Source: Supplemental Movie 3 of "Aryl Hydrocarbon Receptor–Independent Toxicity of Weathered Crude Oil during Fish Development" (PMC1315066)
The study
The authors expose zebrafish embryos to single polycyclic aromatic hydrocarbons or to weathered Alaska North Slope crude oil, and use morpholino knockdown to test whether the aryl hydrocarbon receptors and CYP1A are involved in the effects.

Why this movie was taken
It compares the heart and circulation of live embryos kept in effluent from clean gravel (CGE, control) or oil-coated gravel (OGE), with exposure begun at 4-8 hpf. Four clips play one after another, each with a printed label: one CGE embryo, then three OGE embryos. All are ventral views of 39 hpf embryos still in their chorions, anterior to the left or upper left. Arrowheads mark the atrium (A) and ventricle (V). This is transmitted light with no fluorescent marker; the yolk sac and red blood cells can be watched directly. Ages are standardised to development at 28.5°C. Morpholino status, frame interval and scale are not given in the text available.

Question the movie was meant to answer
How do heartbeat, chamber filling and the movement of blood cells over the yolk compare between control and oil-exposed embryos, and among oil-exposed embryos?

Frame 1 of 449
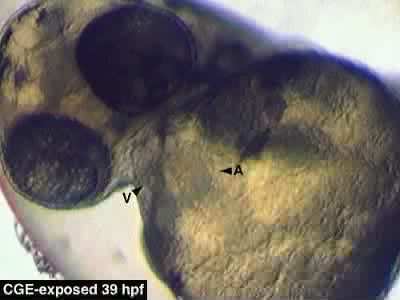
This control embryo, reared in clean-gravel effluent, has a young two-chambered heart wedged between the head and the yolk. At about 39 hpf the zebrafish heart is known to be a thin-walled muscular tube in the midst of looping. Blood crosses the yolk in broad, shallow veins and enters the atrium, whose contraction fills the ventricle; the ventricle then drives blood into the arch arteries. Each beat depends on ion-channel-driven excitation that starts at the inflow end and slows between the chambers, so rate, rhythm, filling and yolk flow can be read as one linked system. The experiment asks whether compounds released from weathered oil disturb that system, and the wider study asks whether aryl hydrocarbon receptors and CYP1A take part.

Here the atrium lies against the anterior yolk and the ventricle sits close behind the eye, at the body's edge. The body wall follows the yolk closely, with no obvious fluid-swollen pericardial space, and the densely pigmented eyes fit the stated age. The chambers are translucent and hard to outline against granular yolk, and single blood cells cannot be resolved. One still cannot show beating or flow, so this frame gives only the anatomical baseline.

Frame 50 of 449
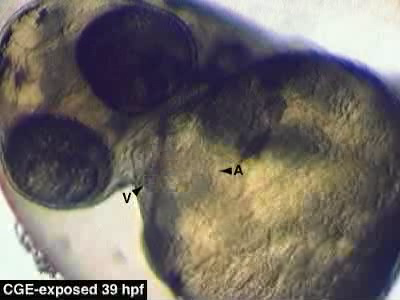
The control heart beats steadily and red cells stream over the yolk toward the atrium. Tissue at the ventricle and beside the atrial arrowhead changes and reverts about once every three frames, roughly sixteen times in this interval, and both chambers share that period. The eyes and yolk outline hold still, so this is cardiac motion and not the embryo shifting. The walls are too faint, and three frames per beat too few, to assign systole or diastole in each chamber or to time the delay between them.

Over the yolk, the fine grain drifts in one coherent direction: it sweeps around the far side of the yolk, turns, and runs headward to the atrium. That is what red cells in the broad common cardinal veins would do, since these veins are known to return blood to the atrium at this age. The drift is somewhat slower or less clear in part of each beat but never turns back, so the venous side seems to fill the atrium almost continuously. No fluid gap opens around the heart, so this control shows no sign of blood or fluid backing up.

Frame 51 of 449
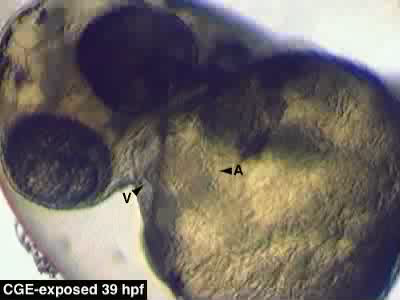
The control heart moves through only about a third of a beat in this one-frame step, so no complete filling or emptying can be seen. The tissue at the ventricle, between the eye and the yolk, looks paler and more sharply folded, which could be a wall caught in another phase of contraction. However, the pigmented eye and head, which do not beat, change texture at the same moment, so a video refresh probably accounts for much of the difference. The atrial region keeps its position and extent against the yolk.

The refreshed grain over the lower yolk says nothing about flow in this step. The streaming toward the atrium described earlier rests on a direction shared across many frames, which redrawn static tissue does not show.

The body wall still lies close against the heart and yolk, with no visible pericardial swelling, so this control embryo shows no sign of fluid accumulating around the heart.

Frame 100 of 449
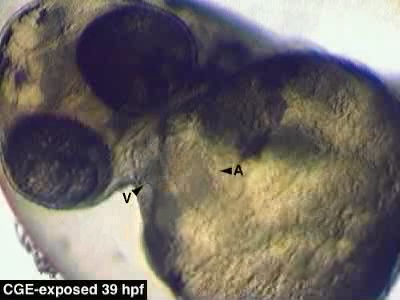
The control heart keeps a steady beat, again one cycle every three frames, for about sixteen more beats. The ventricular tissue behind the eye and the area beside the atrial arrowhead both vary with that period, and neither shows extra variation at half the rate. A regular ventricle following every atrial beat fits this, and dropped ventricular beats do not. The eyes and yolk margin stay put.

The two chambers vary out of step, as alternating atrium and ventricle should, although their walls are too coarse to measure the delay through the atrioventricular canal. The ruddy tint beside the atrial arrowhead is poor evidence of blood volume, because video colour is updated unevenly.

Red cells keep streaming around the yolk and headward to the atrium, without turning back between beats. Steady venous return and a regular beat together mean that what reaches the heart is being passed on. The body wall still hugs the heart and yolk with no net swelling, as expected of a circulation that is not accumulating fluid.

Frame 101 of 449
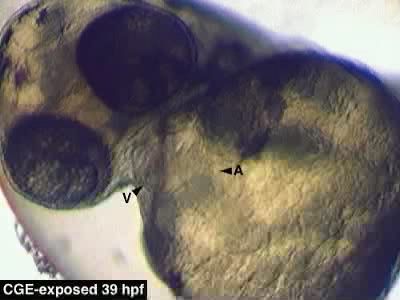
The control heart advances by about a third of a beat here, too small a step to show blood passing from atrium to ventricle. The patch beside the atrial arrowhead pales slightly and the tissue just inside the ventricular arrowhead turns warmer. That would suit a ventricle receiving blood, but the eyes and head are redrawn at the same moment and square blocks lie across the atrium. The colour change probably comes from a periodic video refresh, so it cannot be read as atrial emptying.

The steadier evidence for the pump is the regular cycling of both chambers over the preceding beats, together with red cells still arriving from the yolk veins. No chamber wall can be followed inward in this step. The body wall remains close to the heart and yolk, so there is still no sign of pericardial fluid in this control.

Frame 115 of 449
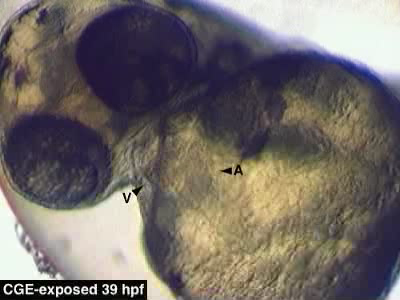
The control heart completes a little more than one further beat, and red cells keep moving over the yolk, until about five frames into this interval. After that the recorded image is held: the heart and the streaming grain on the yolk fall still in the same frame, which no cardiac pause would do, since cells in the veins would coast or slow gradually. The stillness at the end therefore reports the clip and not the animal.

In the moving frames, the tissue just inside the ventricular arrowhead turns from dusky to paler and folded, as a thin wall would when it empties. The slow warming of tone beside the atrium that follows belongs to the held image and is not refilling.

Across the whole clip the control beat stays regular at about three frames per beat, with steady return of red cells to the atrium. The body wall still hugs the heart, with no visible pericardial fluid.

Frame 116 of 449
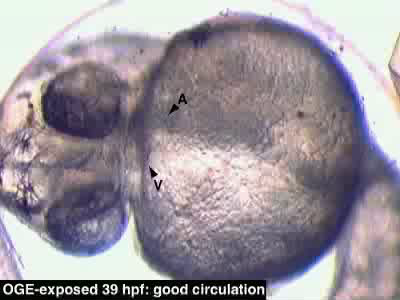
A second animal now replaces the control: an embryo of the same age raised in oiled-gravel effluent, so nothing between these two frames is a response over time. The authors' label credits it with good circulation, which implies that oil exposure had not stopped its heart from pumping by 39 hpf; a single frame cannot confirm this. The body wall and yolk meet the head at a narrow cleft, with no visible fluid-swollen pericardium, much as in the control.

The atrium is marked over the anterior yolk and the ventricle nearer the midline at that cleft. This embryo lies more squarely belly-up, so the different chamber positions need not mean altered looping. Both eyes are pigmented, arguing against gross developmental delay. In other work, tricyclic aromatic hydrocarbons from crude oil disturb cardiac ion currents and conduction. This embryo may be mildly affected, perhaps through lower uptake or sensitivity, but rhythm and yolk flow must be judged from later frames.

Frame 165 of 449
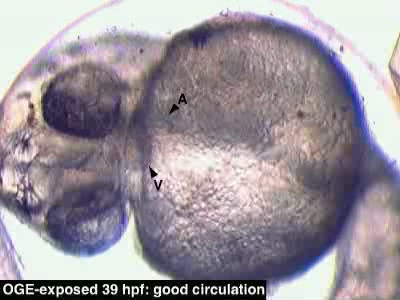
This oil-exposed embryo keeps a steady beat and good venous return, in keeping with the authors' label. Tissue at the ventricle and the area between it and the atrial arrowhead change together once every three frames, the same beat length as in the control if the clips share a playback rate. The eyes and a dark spot on the yolk stay in place.

Red cells stream over the yolk. On the brightly lit flank they move up toward the midline, and on the opposite flank they sweep inward and headward, so the two sides converge as paired cardinal veins returning blood to the heart would. The drift keeps its direction throughout the beat, with no backward step, so whatever backflow occurs inside the heart does not reach the yolk veins.

The ventricle's dusky band varies in width at the beat period, probably as it fills and empties, but the atrium is hard to see against the dark yolk, so the delay between chambers cannot be judged. The body wall stays close to the heart with no growing fluid space. Exposure has therefore left rate and venous return in this individual much like the control's.

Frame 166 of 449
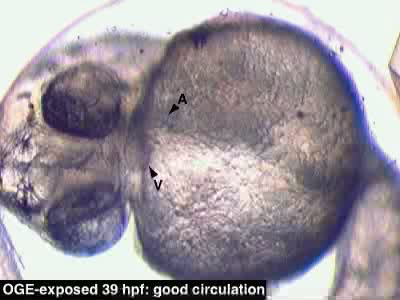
The oil-exposed heart moves through only about a third of a beat in this step, so no complete filling or emptying can be seen. The beads on the bright yolk are redrawn as a smoother texture with short curved streaks. The eyes are redrawn at the same moment and square blocks cross the yolk, so the streaks reflect a video refresh and not a change in flow. The convergence of red cells toward the midline and heart over the preceding frames remains the evidence for circulation.

The change of tint at the ventricle coincides with the refresh, so it is no sign of blood leaving the chamber, and the atrial region shows no clear reciprocal change. The yolk outline and its dark spot stay fixed. The body wall still lies close against the heart, with no visible pericardial swelling.

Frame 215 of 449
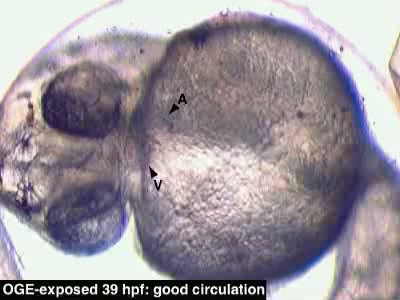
The oil-exposed heart keeps beating regularly, about sixteen more beats at the same three frames each, and red cells keep streaming over the yolk. Cells on the bright flank move toward the midline and cells on the opposite flank sweep inward and headward, while the streaked yolk beside them, the dark spot and the eyes hold nearly still. The direction is the same at every phase of the beat, as continuous venous return would look, and the pattern has not weakened since the start of the clip.

At the ventricle, the dusky band changes once per beat, out of step with the tissue on its atrial side, as alternating chambers would. There is no clear sign of dropped ventricular beats. The atrial wall itself remains hidden against the dark yolk, so the atrioventricular delay cannot be measured.

The body wall still hugs the heart without visible fluid swelling. By beat length, yolk flow and the absence of oedema, this embryo is hard to tell from the control, although contraction strength and ejected volume cannot be compared across the different views.

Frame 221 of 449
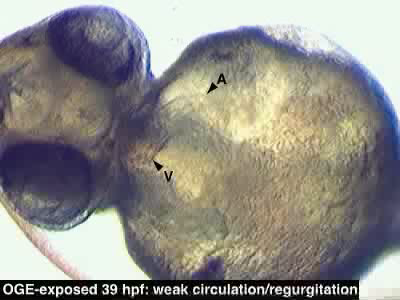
A third animal, another oil-exposed embryo of the same age, now replaces the second, so the contrast is variation between siblings, not a heart failing over time. The authors' label reports weak circulation with regurgitation: blood slipping backward as well as being pumped forward. At this age the zebrafish heart lacks valve leaflets, and in other work some backflow between ventricle and atrium is normal from about 31 hpf (PMC2773122). Backflow within the heart alone would therefore not mark injury; weak net circulation, or backflow reaching the yolk veins, would be the abnormal sign. Weak contraction, a poorly closing canal, or slowed conduction of the kind tricyclic aromatics cause in other work could each produce it.

A ruddy patch at the ventricular arrowhead, in the cleft between head and yolk, is probably blood in that chamber, so the heart is not empty. The atrial region over the anterior yolk is pale. Reddish, beaded texture covers part of the yolk, but one frame cannot show whether those cells advance, stall or reverse. No clear pericardial swelling is visible, and the pigmented eyes argue against gross delay.

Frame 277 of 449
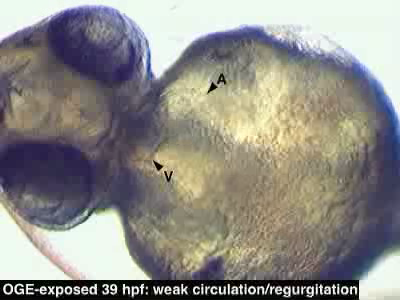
The oil-exposed heart beats regularly but moves blood in jerks, with a small backward step in every cycle. The curved atrial wall swings inward and out once per roughly 3.4 frames, about sixteen times here, and the ventricle changes at the same period, so the chambers appear coupled beat for beat. If the clips share a playback rate, this heart is about a tenth slower than the control or the previous sibling.

Red cells on the yolk advance toward the heart mainly while the atrium re-expands, then nearly stop, and edge backward as the atrium contracts. On both flanks of the yolk the backward step points away from the heart, so it is not the embryo rocking, although each beat also tugs faintly on the body. An atrium that pushes part of its contents back into the veins would do this, and it fits the labelled regurgitation. Net flow still runs toward the heart. Whether weak ventricular uptake or leakage back from the ventricle adds to it cannot be seen.

The ventricle's ruddy tone fades gradually and returns all at once at a video refresh, so it gives no evidence that the chamber holds less blood. No pericardial swelling appears.

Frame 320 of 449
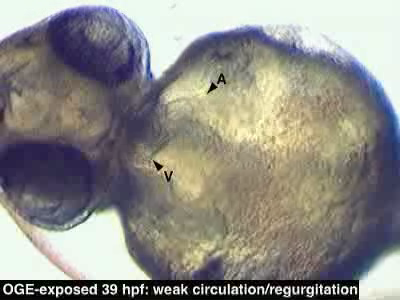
The oil-exposed atrium goes on contracting and relaxing about once every 3.4 frames, so it is not held small. Its curved wall moves down toward the cleft with the head and back out near the atrial arrowhead every three or four frames, some twelve times in this interval, and it happens to be in the low, contracted position in the current frame. The eyes stay in place.

The ventricle changes shape and brightness in time with the atrium, with no clear sign of beats dropped between the chambers, so a 2:1 conduction block is unlikely here. The loss of its orange-tan tone is gradual and not tied to the beat, so it probably comes from video colour and not from poor filling.

Red cells over the yolk again advance toward the heart as the atrium re-expands and edge back as it contracts. The persistence of this stop-and-reverse pattern, beat after beat, supports regurgitation from the atrium into the veins as a steady property of this pump. Forward flow still exceeds backward flow, which would explain weak circulation without complete stasis. No pericardial swelling has appeared.

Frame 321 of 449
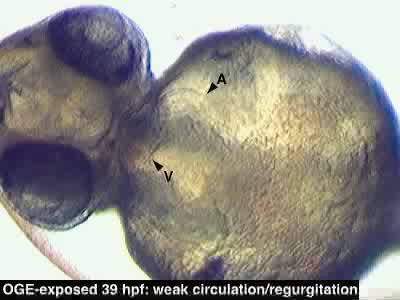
The oil-exposed atrium relaxes and expands. The thin curved line at its margin, low beside the cleft one frame ago, now lies farther out as a broader arc reaching almost to the atrial arrowhead, while the eye and yolk margins stay put. One frame is nearly a third of this heart's beat, and the same outward swing has followed each contraction so far, so this is ordinary atrial relaxation. In earlier beats this is also when red cells on the yolk advanced most toward the heart, so the expanding atrium is probably drawing in venous blood, though the single step cannot show it.

The ventricular tissue turns abruptly more orange-tan. The video is refreshed here, and the tone returns to what it was when this embryo first appeared, so the ventricle has probably held a similar amount of blood throughout and did not fill suddenly now. Blood leaking back from the ventricle could add to atrial filling but cannot be distinguished. No pericardial swelling is visible.

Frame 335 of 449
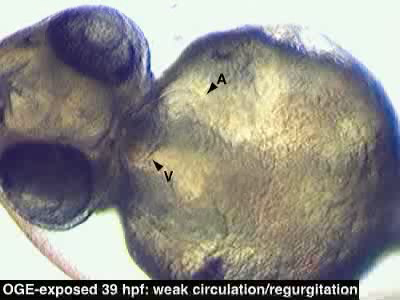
The oil-exposed atrium makes one more ordinary contraction, and then the recorded image is held. Its curved wall starts as a broad arc near the atrial arrowhead, drops quickly toward the cleft with the head as a sharper, lower line, then returns outward while the eye and yolk margins hold still. This takes three to four frames, the same as the beats before it.

When the atrial wall is lowest the ventricular tissue looks broad, and as the atrium relaxes it narrows to a streak beside a sharp fold. Atrial contraction filling the ventricle, followed by ventricular emptying, would produce that order; whether the blood left into the arteries or leaked back cannot be seen.

From about six frames into the interval the atrium, the ventricle and the red cells on the yolk all become still together. Simultaneous stillness of heart and streaming cells marks the end of the clip and not a missed beat or slow pacing. Up to that point the rhythm was regular. No pericardial swelling appears.

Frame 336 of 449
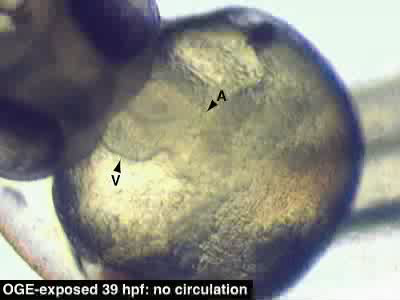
A fourth animal, the most severely affected of the oil-exposed siblings, now replaces the third, so the difference is again between individuals rather than over time. The authors' label says it has no circulation, which need not mean a stopped heart: silent chambers, beats too weak to eject, or atrial beats that fail to conduct to the ventricle would all end flow.

The ventricle bulges over the anterior yolk with a smooth, thin, continuous outline, and both chambers look pale, without the ruddy tone I took as blood in the third embryo. An orange patch lies on the yolk far from the heart, probably red cells that formed but pooled rather than returning to the atrium. The clear ventricular edge might mean early fluid around the heart, but viewing angle could explain it, and no distended pericardium is evident. Zebrafish this young are known to survive without circulation because oxygen reaches tissues by diffusion.

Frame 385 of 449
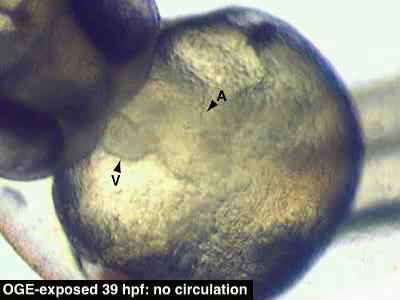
The heart of this embryo beats strongly and regularly despite the label of no circulation, so of the explanations I listed at frame 336, silent chambers can be dropped. The ventricle widens to a smooth lobe, shrinks to a compact, notched one with a sharp fold at its head-side margin, and widens again about once every 3.6 frames, some thirteen times here. The eyes and yolk edge hold still. If the clips share a playback rate, this is about a sixth slower than the control.

When the ventricle is compact, a pale area beyond its notch is widest and a thin line there reaches farther over the yolk; as the ventricle widens, that area narrows. This is probably the atrium, filling while the ventricle contracts and emptying as the ventricle fills. Both chambers share one period with no sign of dropped ventricular beats, which argues against conduction block as the cause of the missing flow.

The beats move no visible blood. The grain over the yolk stays still, and the orange patch on the distant yolk keeps its place and extent, as stalled red cells would. Weak ejection, to-and-fro leakage or failed venous return could each explain this. No clear pericardial swelling has developed.

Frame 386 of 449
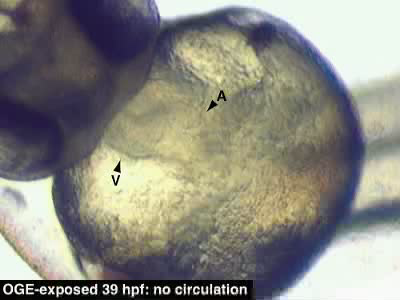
The ventricle relaxes and begins to fill. The rounded, notched lobe gives way to a broader, smoother outline that slants from the cleft toward the atrium, while the eyes and yolk edge hold still. The thin line that ran farther over the yolk fades at the same step, so the atrium has probably drawn in as the ventricle widened. One frame is a little over a quarter of this heart's beat, and the same widening has followed each compact state so far, which makes a coupled beat likely even though one step cannot give the delay between chambers.

The video is refreshed in this frame, so fine differences in texture and tint carry no meaning, but the change of outline fits its place in the regular cycle.

The widened ventricle remains pale, so it gains few visible red cells. The orange patch on the distant yolk keeps its place, still consistent with stalled blood, and no clear pericardial swelling appears.

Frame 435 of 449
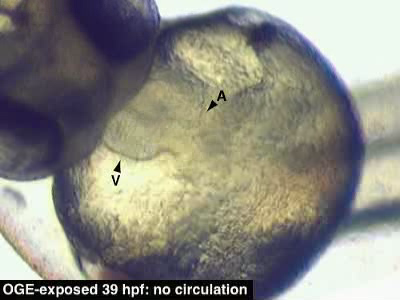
The heart of this embryo keeps its steady beat without visibly moving blood. The ventricle goes through some thirteen more cycles at about 3.6 frames each, and ends this interval as a wide, rounded lobe with a notch on its atrial side, its filled state. The notch is probably the atrioventricular constriction. In each cycle the pale area beyond it narrows as the ventricle widens, then reopens as the ventricle shrinks back toward the head. Atrial contraction filling the ventricle, followed by ventricular contraction while the atrium refills, gives that alternation.

The rhythm has neither slowed nor skipped since the clip began, so the two chambers appear coupled beat for beat; a delayed but complete conduction through the canal cannot be excluded.

The chambers stay pale, the small orange trace near the head does not travel, and the yolk grain and orange patch on the distant yolk stay still. A regular, coupled heart that moves no blood points to too little forward output, to fluid shuttling between the chambers, or to no red cells returning to be pumped. No pericardial swelling has developed.

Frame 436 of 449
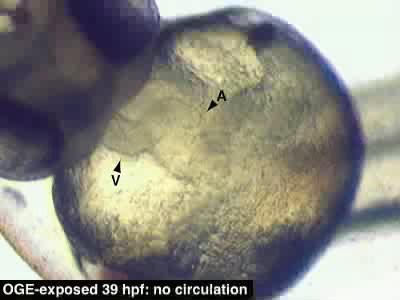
The ventricle contracts, again without visibly moving blood. Its broad, rounded lobe becomes smaller and shallower, the constriction at its atrial edge shifts toward the head, and a sharp fold appears at its head-side margin, while the eyes and yolk edge hold still. A pale area widens beyond the constriction, bordered by a thin line reaching farther over the yolk, probably the atrium filling as the ventricle shortens. Venous inflow or leakage back from the ventricle could each fill it; with no red cells moving on the yolk, fluid passing back and forth between the chambers is the likelier guess.

The video is refreshed in this frame, but the compact, folded shape has recurred in every beat, so the contraction is real even if its exact speed is not.

Both chambers stay pale and the orange patch on the distant yolk keeps its place, still fitting ineffective pumping rather than a stopped heart.

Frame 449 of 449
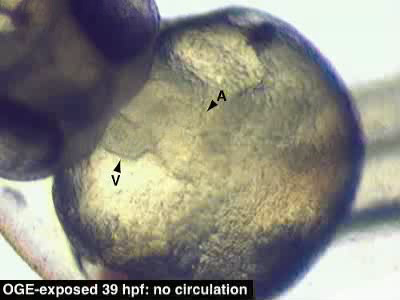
The heart of this embryo makes one more regular beat, and then the recorded image is held. The ventricle widens to a smooth outline reaching toward the atrium while the pale area beyond the constriction narrows, as atrial contraction filling it would produce. It then shrinks back to its compact, notched lobe and the pale area reopens. That order, the same as in the preceding beats, fits conduction from atrium to ventricle.

The compact shape persists only because the clip stops: from about five frames into the interval the heart is frozen between one frame and the next. The control and the third embryo's clips end in the same way, with streaming cells frozen too. No pause, slow pacing or sustained contraction can be read from it.

The orange patch on the distant yolk stays put and both chambers remain pale, so the beat delivers no visible circulation. Among the oil-exposed siblings, impairment thus ranges from continuous flow, through pulsed flow with backward steps, to regular beating without flow, all without obvious pericardial swelling.

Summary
The embryonic zebrafish heart works in series with the yolk veins: venous blood fills the atrium, atrial contraction fills the ventricle, and the ventricle ejects to the body. Valve leaflets are still missing at this age, and in other work some backflow between the chambers is normal from about 31 hpf (PMC2773122). The clips show four different 39 hpf animals, so the movie compares individuals and does not follow a failing heart. Only frame numbers are available as times.

All four hearts beat regularly. The control (1–115) beats about once every 3.0 frames while red cells stream over the yolk to the atrium. The first oil-exposed embryo (116–220), labelled good circulation, has the same beat length and continuous streaming. The second (221–335), labelled weak and regurgitant, beats every 3.4 frames, and its red cells advance in pulses with a small backward step each beat. The third (336–449) beats every 3.6 frames with alternating chambers, yet the yolk is still and a patch of probable red cells stays in place. Three clips end on a held image (107–115, 327–335, 441–449), so apparent pauses there are not cardiac. No embryo showed obvious pericardial swelling.

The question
The movie answers much of it. Flow over the yolk is almost continuous toward the heart in the control and one oil-exposed embryo, pulsed with brief reversal in another, and absent in the last. If the clips share a playback rate, the two impaired hearts are roughly a tenth and a sixth slower than the control, a small difference beside the loss of flow. In the regurgitant embryo, cells advance as the atrium re-expands and edge back as it contracts, while net flow stays forward. In the last, the atrium and ventricle alternate beat for beat without visible blood transfer. Neither shows the half-rate ventricular beating visible in the companion movie of 2:1 block under a single aromatic hydrocarbon. Absolute rate, ejected volume and atrioventricular delay cannot be measured, because the frame interval is unknown, a beat spans only three or four frames, and views differ. Blood colour is unreliable, since video refreshes change it. One control cannot show normal variation or establish oil as the cause.

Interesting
First, the last heart beats regularly, with its chambers coupled, but drives no circulation (336–449). The failure probably lies in contraction strength, fluid shuttling between chambers or venous return, and not in dropped beats. I am confident of the beating and of the still yolk, and moderately so of the coupling. High-speed imaging of chamber volumes with calcium or voltage reporters would separate these.

Second, in the regurgitant embryo the backward step on the yolk coincides with atrial contraction (222–320). The atrium may be emptying partly into the veins because the ventricle accepts too little. I am fairly confident of the reversal, but its cause is a guess. Tracking labelled red cells at the inflow and at the atrioventricular canal together would show where the backflow starts.

Third, red cells lie pooled on the yolk without circulation or obvious pericardial swelling (336–449). The authors describe pooling on the yolk in an oil-exposed 36 hpf embryo in a companion movie, so stasis can be present early. Whether circulation ever started in this animal, and whether oedema follows, is unknown. Time-lapse of gata1:DsRed embryos from about 24 hpf, tracking pericardial area, would tell whether pump failure precedes oedema.

